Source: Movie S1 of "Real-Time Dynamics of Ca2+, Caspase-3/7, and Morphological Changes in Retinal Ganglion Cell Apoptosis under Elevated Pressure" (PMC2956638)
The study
The authors built a pressurised incubation chamber on an inverted microscope to follow single live cells for many hours under controlled hydrostatic pressure. They use differentiated RGC-5 cells, a retinal ganglion cell line (rat or mouse origin uncertain), and measure cell body area, number of neurites, intracellular calcium and caspase-3/7 activity.

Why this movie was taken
It belongs to the set imaging cell shape and caspase-3/7 together, without the calcium probe. Cells are held at 100 mmHg, comparable to eye pressure in acute glaucoma; separate controls, not shown here, were at 15 mmHg. Grey is the phase-contrast image; red is the fluorescent probe MR-(DEVD)2, which reports caspase-3/7 activity (brighter with more activity). Single panel, 121 frames covering 20 h; one second of play is stated to be one hour, so about 10 min per frame (calculated, no clock printed). Scale bar 20 µm.

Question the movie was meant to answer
Do cell body, neurites and caspase-3/7 signal change over 20 h at this pressure and, if so, when, and how much do individual cells differ?

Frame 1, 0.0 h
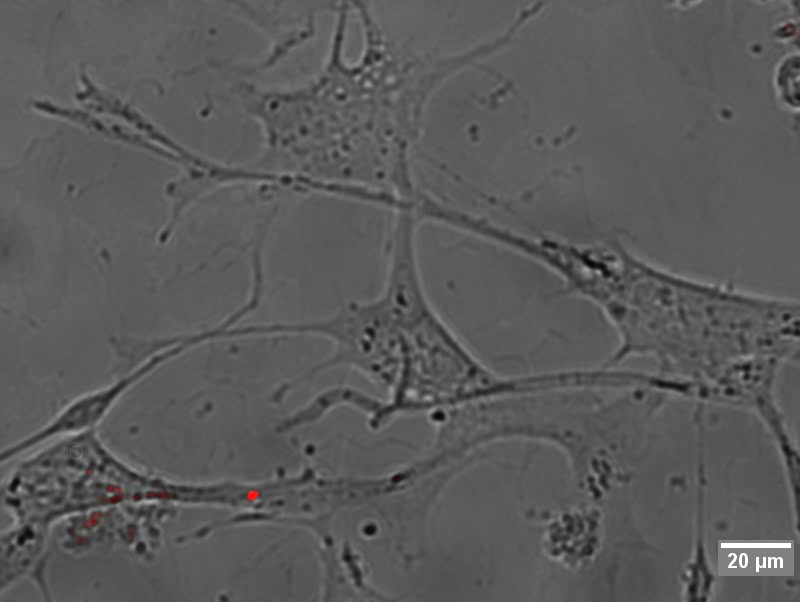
These differentiated RGC-5 cells are in a neuron-like, adherent state: flattened bodies hold onto the substrate and extend long, branching neurites, several of which cross or touch neighbouring cells. In cells like these, microtubules support the neurites and carry organelles along them, while actin and adhesions keep the body spread and tension balanced. The dark granules in the bodies and the beads along the neurites are probably vesicles, lysosomes or mitochondria.

The experiment asks whether 100 mmHg disturbs this balance or starts apoptosis. Hydrostatic pressure pushes equally from all sides and water barely compresses, so simple crushing is unlikely; any response would more probably pass through membrane, cytoskeletal or calcium signalling. Caspase-3 and -7 are the executioner proteases of apoptosis, and cleavage of MR-(DEVD)2 at their target sequence releases its fluorescence.

At the start, most cells look intact, with spread bodies, continuous neurites and no detectable caspase signal. The exceptions are faint puncta in the lower-left cell and the granular clump beside it, plus one intense spot along the process extending from that cell. The clump may be debris from an earlier death. Released Magic Red dye is known to collect in lysosomes, so puncta alone do not establish that this cell is dying. One frame cannot attribute this signal to pressure.

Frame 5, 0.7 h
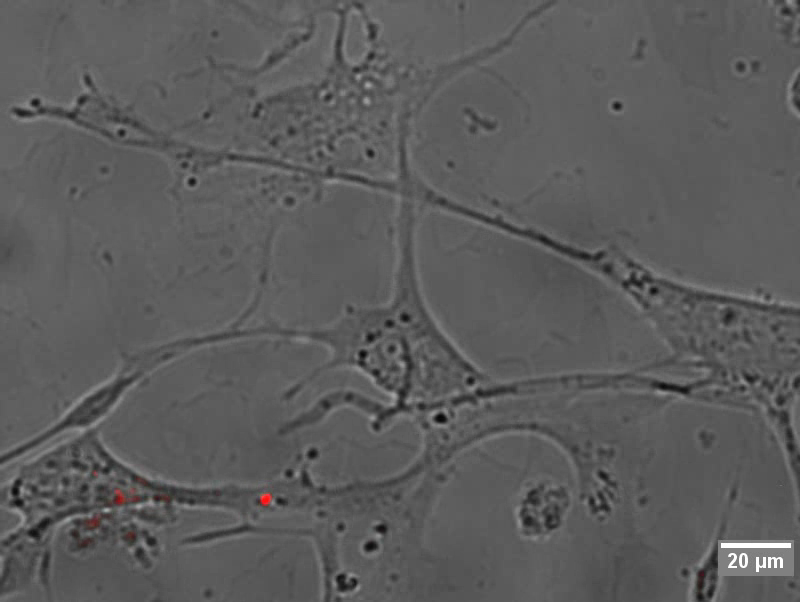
The cells are remodelling their adhesions and tension while staying spread, with no sign of general collapse. The large right-hand cell draws in the short spike and concave margin facing the central cell, leaving fine strands that look like retraction fibres, membrane tethers still stuck to old adhesions. Its long neurite pulls straighter and loses a side branch near the far end, yet its tip creeps outward, so this is probably actomyosin tension with selective pruning. Below this cell, the thin process from the bottom-edge cell lets go between 0.3 and 0.5 h and shortens, as a tethered neurite under tension would. The upper cell meanwhile spreads a thin, granular lamella beneath the neurite crossing it.

Caspase signal remains confined mostly to the lower-left cell and clump, without clear brightening. The intense spot moves about 4 µm outward along the process, far slower than typical motor-driven runs. Such remodelling is common in healthy cultures, so pressure need not be the cause.

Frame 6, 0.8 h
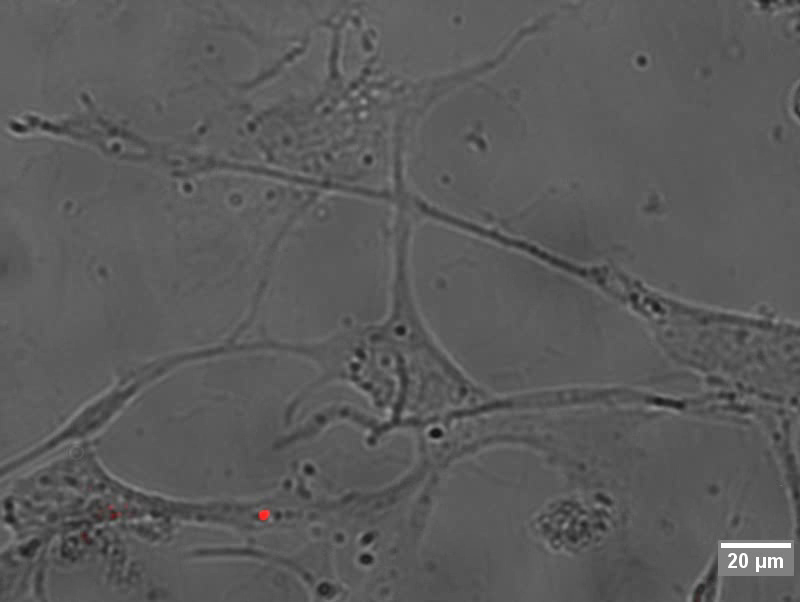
Tension is still being redistributed between the cells, and protrusions that looked like growth are being withdrawn. The upper cell pulls back most of the granular lamella it had spread beneath the crossing neurite, so that spreading was transient. The slender strand rising to this spot changes from curved to nearly straight, as a still-attached tether does when one end is pulled. The large right-hand cell draws the granule-rich base of its neurite several micrometres away from the tip, which holds its place, so the neurite is probably tightening against a firm distal adhesion. Beneath the lower-left cell, a thin process loses its kink and relaxes into a smooth curve as the short side strand joining it to the cell above disappears, so a tether has probably let go.

The loose granular clump now touches the curved process's beaded end; whether it drifted or was pulled is unclear.

The weak caspase puncta dim, but focus also shifts. The intense spot stays put relative to its process, so there is no evidence of spreading executioner activation.

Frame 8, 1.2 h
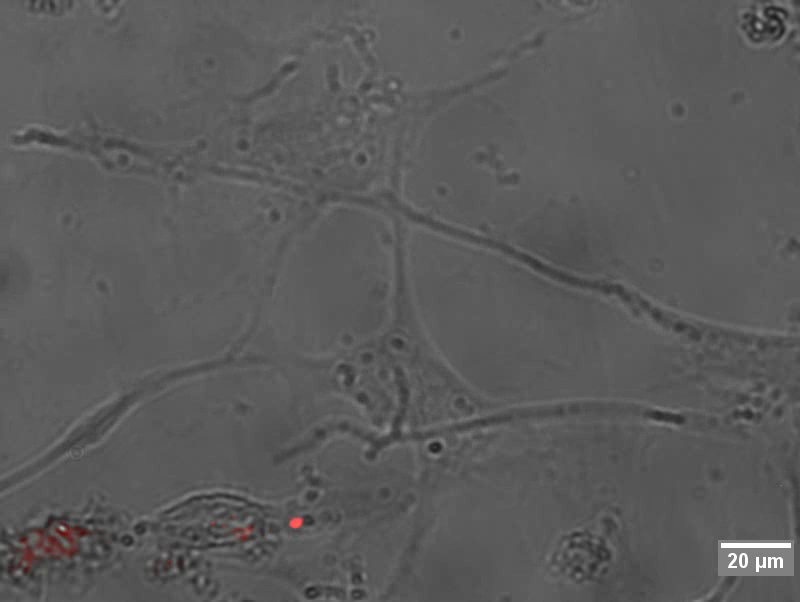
The lower-left cell suddenly loses its spread, adherent shape. At 1.0 h its body is still broad, though the corner beside the overlying spindle-shaped cell is thinning. Ten minutes later, a compact lens about 30 µm long lies farther along its former process. This fits abrupt failure of rear adhesions, with cortical actomyosin pulling the body toward the remaining distal attachment. The intense spot shifts outward in the same interval, so it was probably carried with the shortening cell. The distal branch beneath the central cell is also lost from view, although focus has softened there.

Caspase signal brightens clearly in the granular mass left behind but stays weak and punctate in the compact body. Whether this mass is the earlier clump or part of the cell is unclear, and focus may contribute. Contraction could begin apoptosis or be a migratory recoil; the weak body signal cannot decide.

The large right-hand cell is also withdrawing, but gradually: the granular base of its neurite slides back about 10 µm from 0.8 to 1.2 h. The upper and central cells stay spread, so the responses differ in speed and are not one synchronous collapse under pressure.

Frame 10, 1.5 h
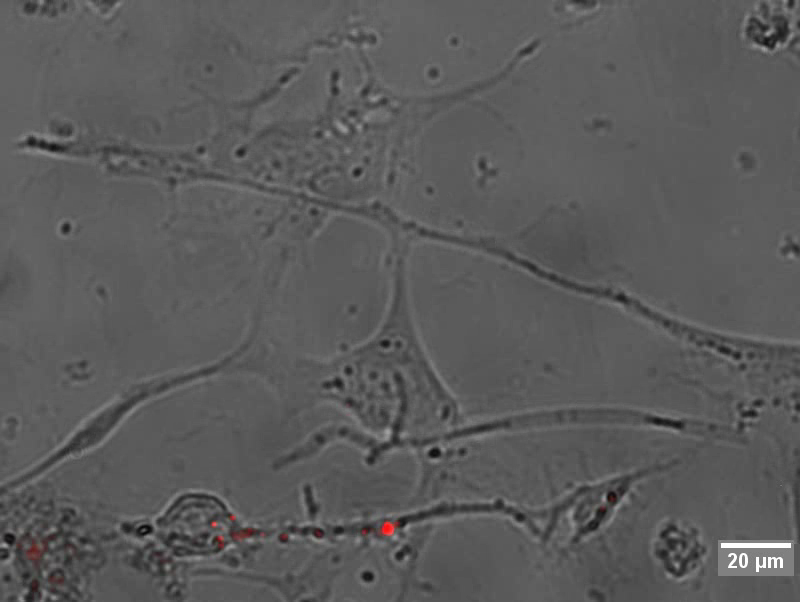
The compact cell now rounds up while joined to a long process, which is starting to break into beads. Between 1.2 and 1.3 h an approximately 85 µm process appears in one step, ending in a small flattened expansion, or perhaps a separate cell. Growth cones typically advance tens of micrometres per hour, so this is probably an existing neurite coming into focus or being pulled into place. The body then shrinks from about 30 to 20 µm long as the proximal process changes from smooth to beaded, which suggests local microtubule loss or membrane-tension instability.

The intense caspase spot shifts about 27 µm outward, then stalls. Weaker puncta now lie in the body, along the beads and in the terminal expansion, fitting signal in organelles rather than whole-cell activation. The granular mass dims, so its earlier brightening was not sustained.

The large right-hand cell draws its granular front back roughly another 13 µm, and its broad sheet thins until mainly the neurite base and a granular lower edge remain in view, probably actomyosin retraction of the body behind a neurite that holds. The central cell narrows beside its long neurite, while the upper cell spreads again beneath the crossing neurite. These two stay attached, so the responses remain individual.

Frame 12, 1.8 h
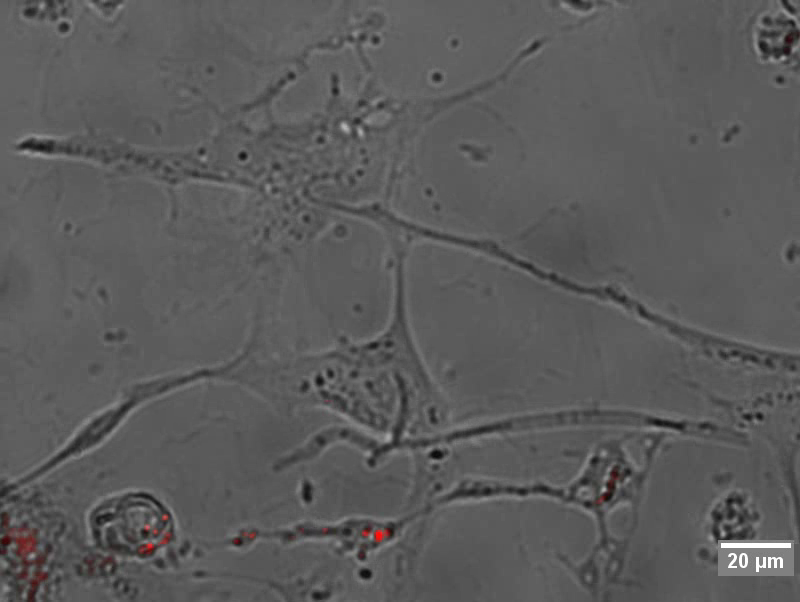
The rounded body and the process it was attached to come apart. At 1.7 h only a fine strand joins them; ten minutes later the strand is gone, and the body lies about 18 µm back toward the granular mass. This probably reflects a thinning tether giving way under tension. The body stays smooth and about 23 µm wide, with no obvious blebbing. Its caspase puncta remain peripheral, so apoptosis is possible but not shown.

The distal end behaves as living cytoplasm: it swells and spreads new branches toward the central cell's neurite and away from it, while its beaded rear withdraws. It is therefore more likely a separate motile cell than the rounded cell's terminal expansion, as I had favoured, though a detached fragment cannot be excluded. Its puncta persist without stopping protrusion. The granular mass brightens again, so its signal fluctuates.

The upper cell pushes granular cytoplasm across the neurite, hiding a short segment. Neither side recoils, so it is probably covered rather than cut.

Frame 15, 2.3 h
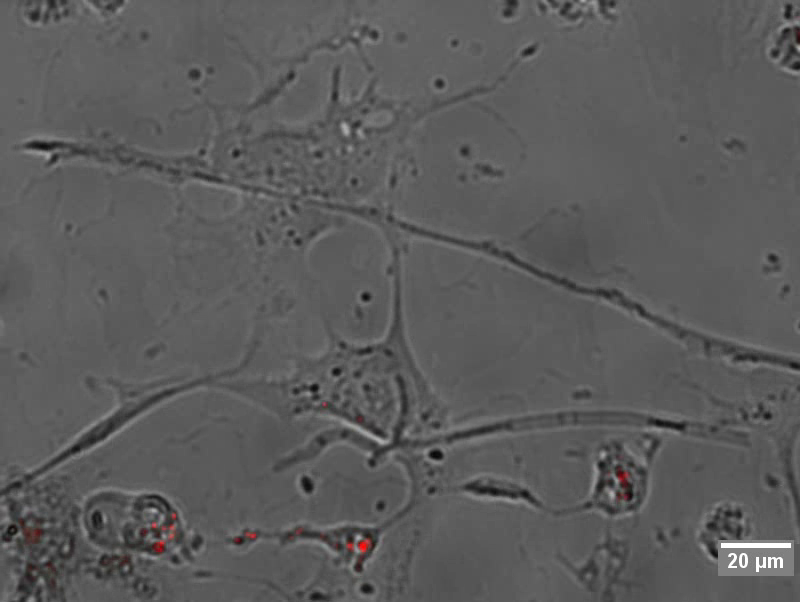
The beaded process and the cell at its far end are pulling apart into compact, caspase-punctate bodies. By 2.0 h the link between distal cell and dark middle segment has thinned; by 2.3 h that segment is an isolated spindle held by one slack thread. The distal cell draws into an oval and loses continuity with its lower branch, leaving a faint remnant, so the spreading I took as motility did not last. The portion with the intense spot bunches into a small body. Cortical contraction with local cytoskeletal loss could do this; whether these are cells or neurite fragments is now less certain.

The rounded body swells a smooth lobe toward the granular mass, resembling a large bleb, while its puncta stay on the opposite side. Blebbing fits apoptosis but also recoil.

The crossing neurite is again visible as continuous by 2.2 h, confirming that it was covered. The central cell gains only a second weak punctum and stays spread; the spindle-shaped neighbour extends a small lamella.

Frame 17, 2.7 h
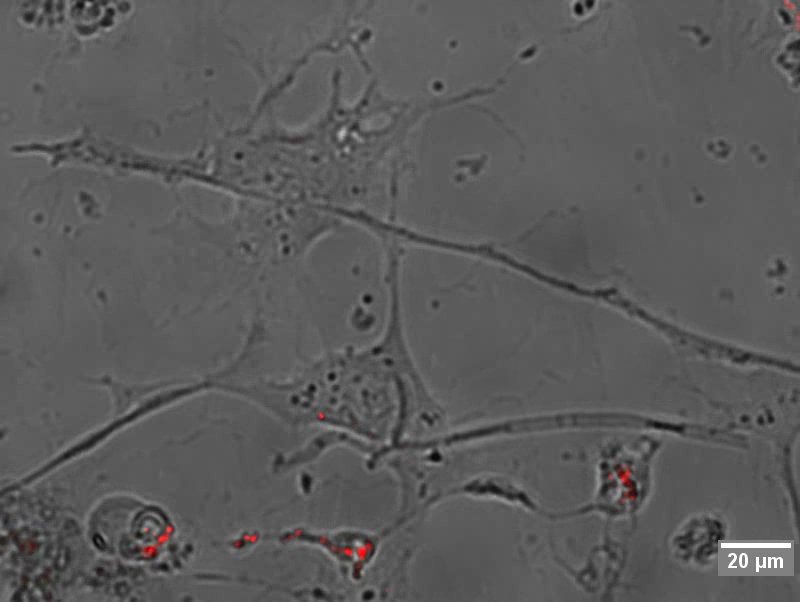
The rounded body is losing control of its volume. Its smooth lobe inflates into a large, clear, nearly spherical balloon, while the dense cytoplasm is packed to one side. Motile blebs usually retract within minutes, but this one has persisted and enlarged for over 20 minutes, so its membrane has probably separated from the cortex without effective actomyosin repair. That makes simple recoil less likely. Its caspase puncta gather into a brighter crescent in the dense half, which supports apoptosis, although swelling also fits osmotic failure and clustered organelles could concentrate the dye.

The piece carrying the intense spot also brightens, with signal extending along its beads. A fine strand now visibly links it to the dark middle spindle, so I was wrong to call that spindle isolated.

The central cell keeps one brighter punctum and stays spread. The large right-hand cell's neurite tip changes from blunt to a slender spike, advancing about 3 µm, so outgrowth continues beside this probable death.

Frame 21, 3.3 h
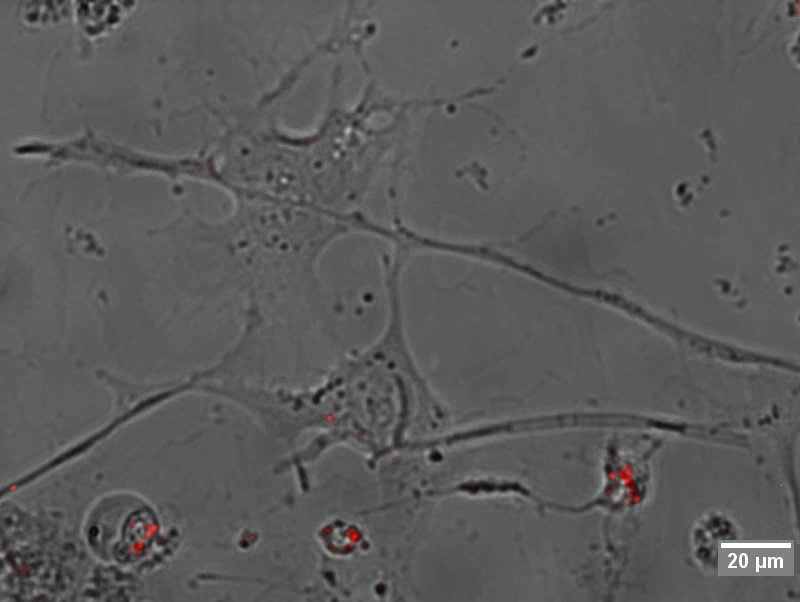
The caspase-punctate piece that carried the intense spot is collapsing into a separate rounded body. It draws in its beaded tail between 2.7 and 3.0 h, then forms a body about 13 µm across with a clear centre and puncta around the rim. Its strand toward the middle spindle no longer reaches it, and one small beaded remnant is left behind. Retraction followed by local swelling would fit failing cytoskeletal support and volume control, but the rim could simply be lysosomes displaced by a vacuole, so it is not proof of stronger caspase activity.

The distal body beyond the spindle is different: its caspase signal nearly doubles from 2.7 to 3.3 h while that of the rounded piece and the ballooned body falls. Because the others dim, a shared focus or illumination change cannot explain this, and fresh cleavage in that body is likely, though dye gathering in organelles may add to it.

The ballooned body barely enlarges further and keeps a sharp outline, so its swelling has slowed without visible rupture; its puncta stay in the dense half.

The upper cell's concave edge thickens into a dark arc, probably actomyosin under tension, as its granular cytoplasm again obscures the crossing neurite. The central cell keeps weak puncta and stays spread, so degeneration remains confined to neighbouring pieces.

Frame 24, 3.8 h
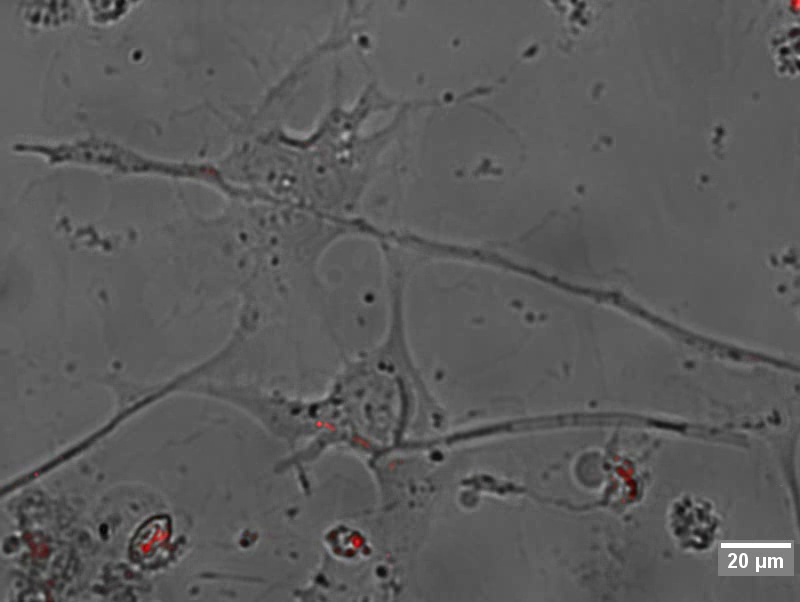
The distal caspase-punctate body and the dark middle segment lose surface control together. Between 3.7 and 3.8 h each produces a clear, round bleb, about 9 and 5 µm across, as the thread joining them becomes beaded. Because they bleb in the same ten minutes, they probably share cytoplasm, so one degenerating cell and its process now seems likelier than separate cells. The blebs suggest membrane detaching from a weakened cortex. The distal caspase signal, which had risen until 3.5 h, falls by about 60% in the ten minutes in which the bleb appears, a larger drop than in the other dying bodies. Dye leaking through a failing membrane would explain this, so late apoptosis turning lytic is more likely than osmotic failure alone, though neither is proven.

The earlier balloon loses its sharp edge by 3.7 h and is a faint ghost at 3.8 h, while the dense half becomes a compact, dark-rimmed oval that keeps its puncta. The balloon membrane has probably become leaky or collapsed, although focus may contribute.

The central cell gains caspase signal: its puncta lengthen into short chains along the lower margin, and a weaker one persists nearby. Its body and neurites stay spread, so this could be low-level activity or dye gathering in lysosomes rather than commitment to death.

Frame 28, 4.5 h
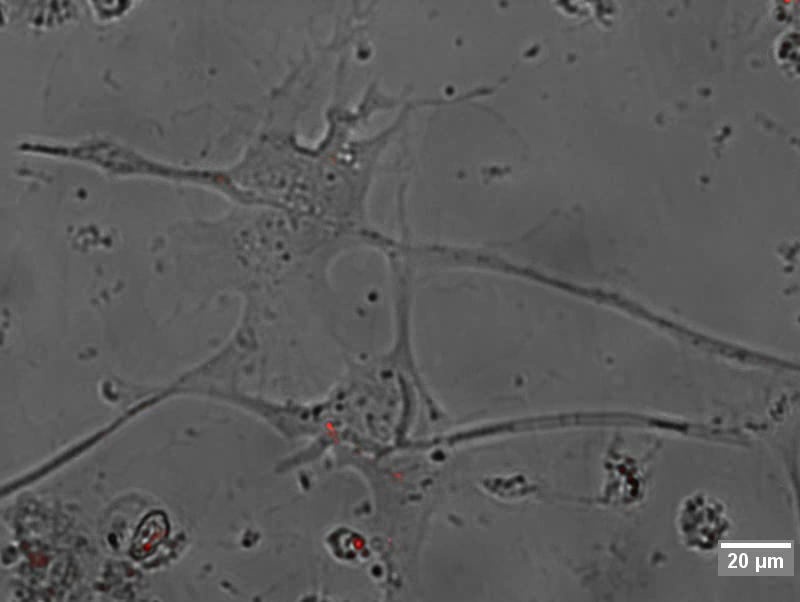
The long neurite running into the central cell's branch point is still transporting cargo. Caspase-reporter puncta advance about 20-40 µm toward that branch point between 3.8 and 4.0 h (which punctum is which is uncertain), hardly move by 4.2 h, then fade. This run-and-pause pattern fits lysosomes or endosomes hauled by motors on intact microtubules. It supports trapped dye over local executioner activity in these healthy processes. The central cell's own puncta regroup without spreading, and it stays attached.

The degenerating piece loses its blebs separately: the middle segment's by 4.0 h, the distal body's by 4.3 h. The distal body turns granular and its signal dims. Bleb retraction is possible, but leakage and loss of freed dye are likelier. The lower-left balloon persists as a pale ring, favouring a leaky membrane over collapse.

The upper cell's contractile edge deepens from an arc into a U as granular cytoplasm covers the crossing neurite again. A weak punctum beside that edge does not stop this remodelling.

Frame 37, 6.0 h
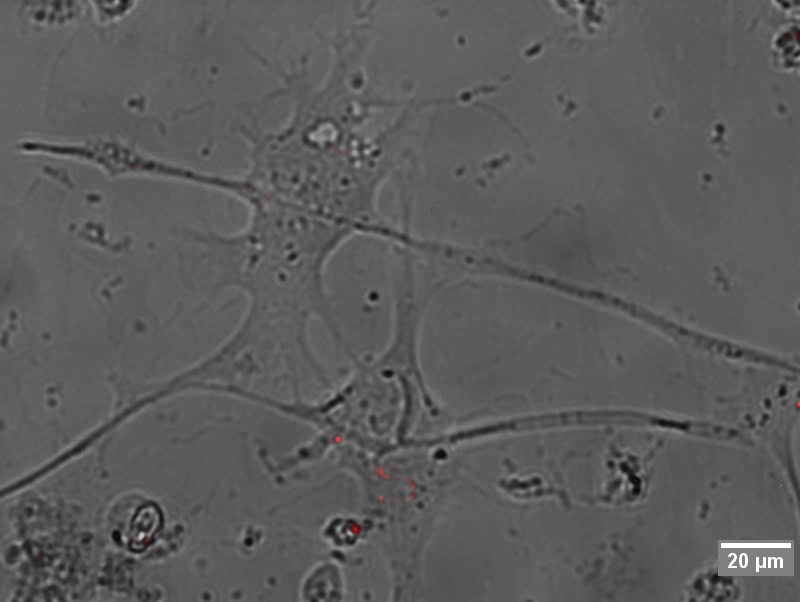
The upper cell completes the closure suggested by its U-shaped edge: by 5.0 h the arms have joined around a phase-bright pocket about 8 µm across, which persists to 6.0 h. This may be a patch of bare substrate enclosed by contractile cytoplasm, or a large fluid vacuole; phase contrast cannot separate them. Its lower sheet meanwhile comes under tension: a second gap opens near the central cell from about 5.3 h and enlarges, leaving narrow struts, while the left margin turns concave and trails fine fibres. The crossing neurite stays continuous.

In the central cell, the clustered caspase-reporter puncta separate, leaving one at the lower-left margin and several weak ones in the process below. Organelle transport or fresh dye cleavage could do this, but neither produces diffuse signal, and the cell stays spread.

The dead pieces lose their signal at different rates. The distal body has gone dark by 5.0 h and the lower-left body flickers and ends dim, as expected if dye escapes through damaged membranes. The small body that rounded up at 3.0 h retains one bright spot, probably dye held in a still-closed compartment.

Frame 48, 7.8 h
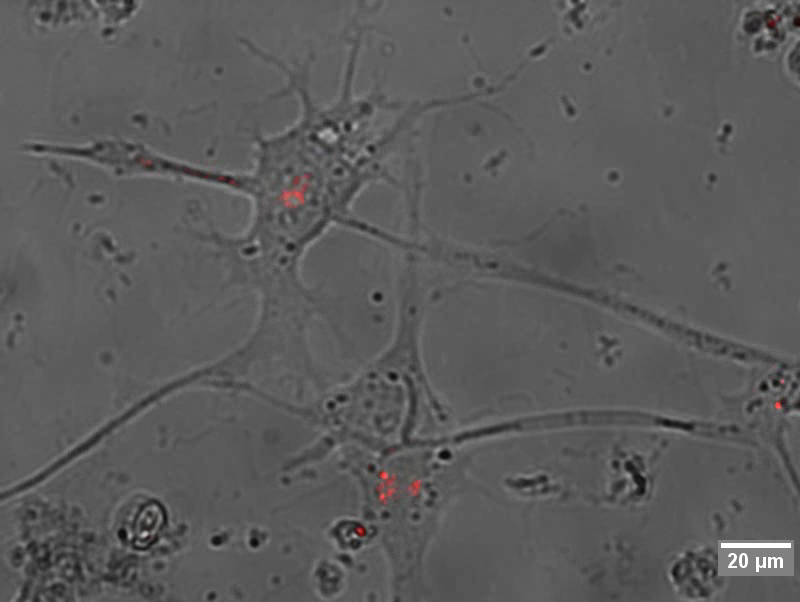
The upper cell is concentrating caspase-reporter signal while tightening its body. A faint patch at 7.2-7.5 h becomes a bright cluster by 7.8 h, as the lower-right edge straightens into a dark, taut border and the upper margin is left with slender processes and probable retraction fibres. Actomyosin tension probably drives the shape change. Rising caspase-3/7 activity could explain the signal, but the cluster is ring-like rather than diffuse, so lysosomes gathering near the nucleus remain possible. It also overlies the path of the crossing neurite, whose nearby segment gains puncta, so ownership is uncertain. There is no blebbing or rounding to show death.

The enclosed pocket becomes smaller and irregular, so the closure continues, whether it holds fluid or bare substrate.

The central cell's lower-left punctum moves along the margin between 6.0 and 7.0 h and joins the cluster below, favouring transport. That cluster also gains puncta and brightens, so fresh cleavage may add to it. The body stays spread, while its left process thins.

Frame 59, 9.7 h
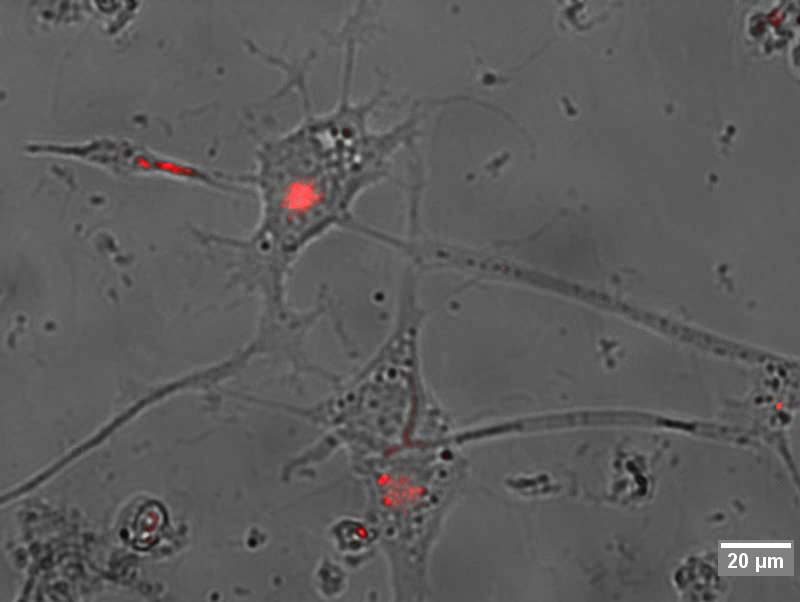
The upper cell packs its caspase-reporter signal into a compact mass about 10 µm across while pulling in its edges. The ring fills in and ends brightest at 9.7 h, although dips at 8.5 and 9.0 h shared with the central cell suggest focus or illumination contributes. Rising caspase-3/7 activity or dye-laden lysosomes gathering beside the nucleus could explain it. The crossing neurite's puncta move away while this mass stays, so it probably belongs to the cell body.

That neurite thins beside the body as its dark cytoplasm and puncta shift about 13 µm toward its tip. Their joint movement favours slow bulk redistribution over individual motor runs.

Between 9.0 and 9.3 h the upper cell withdraws most of its upper-right process, leaving faint fibres, while its lower sheet narrows to a neck. Increased contractility or failing adhesions could do this; without blebbing or rounding, death is not established.

The central cell's two clusters merge, yet it stays spread. A weak linear signal also appears along the dark curved rod that crosses the cell and continues into its thick right process, but only where the cell covers it. This is probably dye bound to the rod or to membrane wrapped round it, rather than a site of caspase activity.

